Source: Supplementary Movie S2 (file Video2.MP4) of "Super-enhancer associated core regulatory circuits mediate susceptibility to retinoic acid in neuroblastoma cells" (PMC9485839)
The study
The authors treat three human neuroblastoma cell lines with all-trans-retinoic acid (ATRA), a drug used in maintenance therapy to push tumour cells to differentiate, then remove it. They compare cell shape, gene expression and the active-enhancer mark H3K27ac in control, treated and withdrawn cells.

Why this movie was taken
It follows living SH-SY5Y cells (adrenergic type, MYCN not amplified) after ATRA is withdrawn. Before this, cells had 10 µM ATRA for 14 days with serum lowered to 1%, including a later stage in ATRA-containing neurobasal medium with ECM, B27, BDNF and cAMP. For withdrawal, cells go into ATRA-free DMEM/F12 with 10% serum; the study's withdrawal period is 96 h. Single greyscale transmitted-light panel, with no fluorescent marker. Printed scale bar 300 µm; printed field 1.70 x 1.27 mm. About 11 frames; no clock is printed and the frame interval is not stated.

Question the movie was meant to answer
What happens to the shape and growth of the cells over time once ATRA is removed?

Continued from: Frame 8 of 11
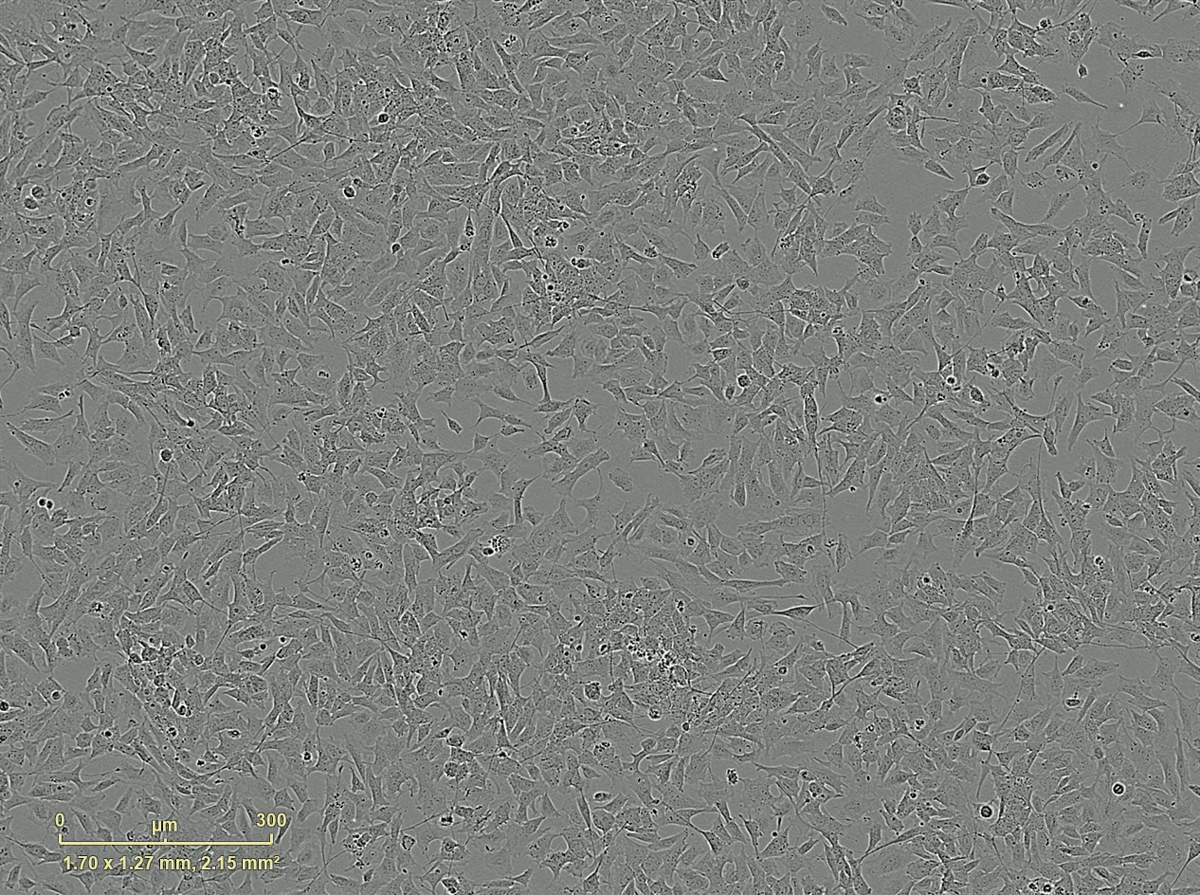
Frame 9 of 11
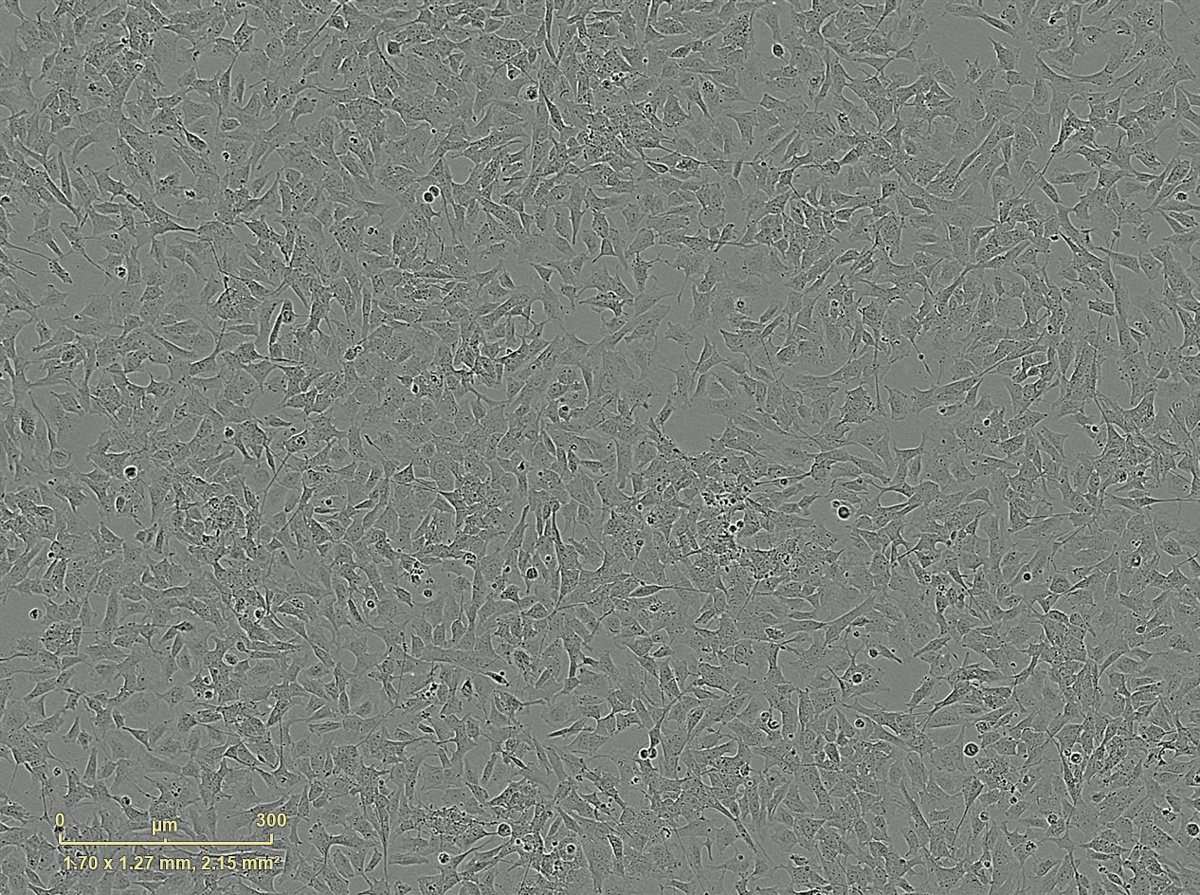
The population is still expanding and flattening, but the layer stays mobile and pulls open in places as it fills. The whole field has shifted by about 220 µm, so I judge this by the refractile cluster and its neighbours. The sparse upper-right patch has mostly moved out of view, and the upper right now shows ground that lay lower before, so its fuller look is not regrowth. Within shared ground, flat cells have narrowed the old clearing and clear ground has halved to under 3%, while dense areas around it remain full, consistent with continued division. If the shift came from handling the plate, that handling did not make this spread layer contract.

Just above the refractile cluster, however, a smooth-edged rounded gap now lies where cells had been spread. Those cells probably retracted or crawled apart under actomyosin tension, with weak adhesion or debris nearby helping; a cell detaching during handling is also possible. Cell cover is therefore not increasing everywhere.

The cluster still holds as many bright bodies as before, so its clearance is slow. The straight process at far right also persists, as does the one descending into the old clearing, again showing that some neurite-like extensions outlast regrowth.

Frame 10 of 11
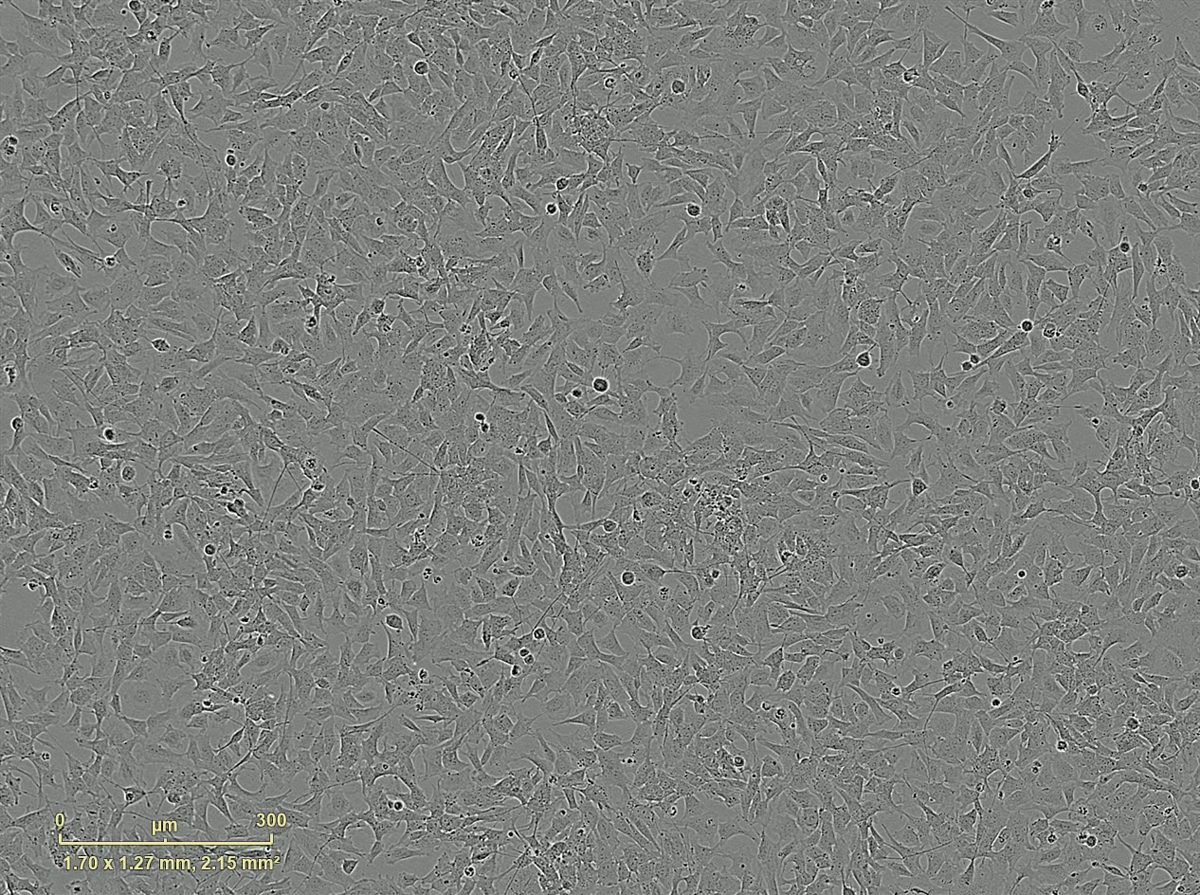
The layer is now almost continuous, so cover has nearly stopped changing and is a poor guide to growth. Flat polygonal cells fill more of the pockets below and left of the refractile cluster without thinning their neighbours, while clear ground stays between 2% and 3% overall. Large, smooth round cells look more numerous among the spread ones, and some lie in touching pairs. That fits mitotic rounding and recent division continuing at near confluence, though loosening dying cells can look similar and none can be followed through cytokinesis.

The layer still pulls on itself. The gap above the cluster has changed outline without closing, and a second smooth-edged gap has opened to the cluster's left, beside a dense cord of cells. Actomyosin tension probably gathers cells into such cords.

The refractile cluster has now lost about a third of its bright bodies and is hard to tell from the layer around it. Its live cells have probably flattened while debris detaches or is engulfed by neighbours.

Several thin, taut processes now cross the flat cells left of the cluster, while the one at far right is no longer clear. Neurite-like extensions thus seem to turn over, and some of the new ones may be retraction fibres.

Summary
SH-SY5Y shape reflects a balance between neurite support (ATRA-driven transcription, BDNF–TrkB, cAMP) and the spreading, contractility and growth that serum promotes. No clock, interval or mark of the medium switch is given, so times are frame numbers; frame 11 repeats frame 10. In frames 1–2 the cells were tapered, clustered and partly linked by fine neurites. By frame 3 they had contracted into compact clumps joined by taut strands, and clear ground rose from about 16% to 38%; the field also shifted, so medium change, serum-driven RhoA contraction and some detachment may all have contributed. From frame 4 the cells re-spread, left the clumps and lost most long, gap-spanning strands. Cover and visible cell number only regained their starting levels by frame 6, so dispersal from clumps explains much of that rise. In frames 7–10 both passed the starting level, which favours division, and by frame 10 the cells formed an almost continuous, flat, polygonal layer with more round, possibly mitotic cells. Tension still opened gaps in frames 9–10, and a few thin processes remained.

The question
After withdrawal, the cells lose most of their clustered, neurite-linked organisation, become flatter and more polygonal, and expand to near confluence. Frames 1, 3, 6, 8 and 10 show this best. The movie answers clearly for shape and cover, but only partly for cause and growth. A rough count ends only some 15% above the start, so much of the extra cover comes from flattening, and no cytokinesis was followed. The companion movie of BE2C cells after withdrawal helps: they too spread and gain cover, but keep raised clumps and many long, fine processes to the end. Spreading and cover gain are thus not special to reversion; loss of the neurite network is the more telling change. That is a different line, not a control. Serum rose as ATRA, BDNF and cAMP were removed, so the movie cannot assign the reversal to ATRA loss or show that neuronal genes were switched off.

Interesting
First, contraction preceded re-spreading (frames 3–4). It may be a brief RhoA response to serum, or an effect of handling. A larger field shift before frame 9 brought no contraction, which weakens handling alone, although the cells were by then well spread. I am confident of the shape change, not its cause. Test it with ROCK inhibitor, serum-free withdrawal and a mock medium change with ATRA retained.

Second, many late cells are broad and flat (frames 8–10), unlike the earlier tapered ones. They could be spread adrenergic cells, or a shift toward the substrate-adherent, mesenchymal-like state that SH-SY5Y can also adopt [PMC9463316]. Flattened cells also appear in this line during retinoic acid plus palbociclib treatment [PMC12676116], so they need not arise from withdrawal. The flattening is clear; the state change is a guess. Stain for PHOX2B, PRRX1 and vimentin, and track lineages to separate conversion from selective growth.

Third, thin processes still cross flat cells in frame 10. They could be surviving neurites in a slow-to-revert subset, new neurites or retraction fibres; my confidence is low. Sparse membrane labelling with live tubulin, then βIII-tubulin and EdU staining, would show their origin and whether their owners divide.

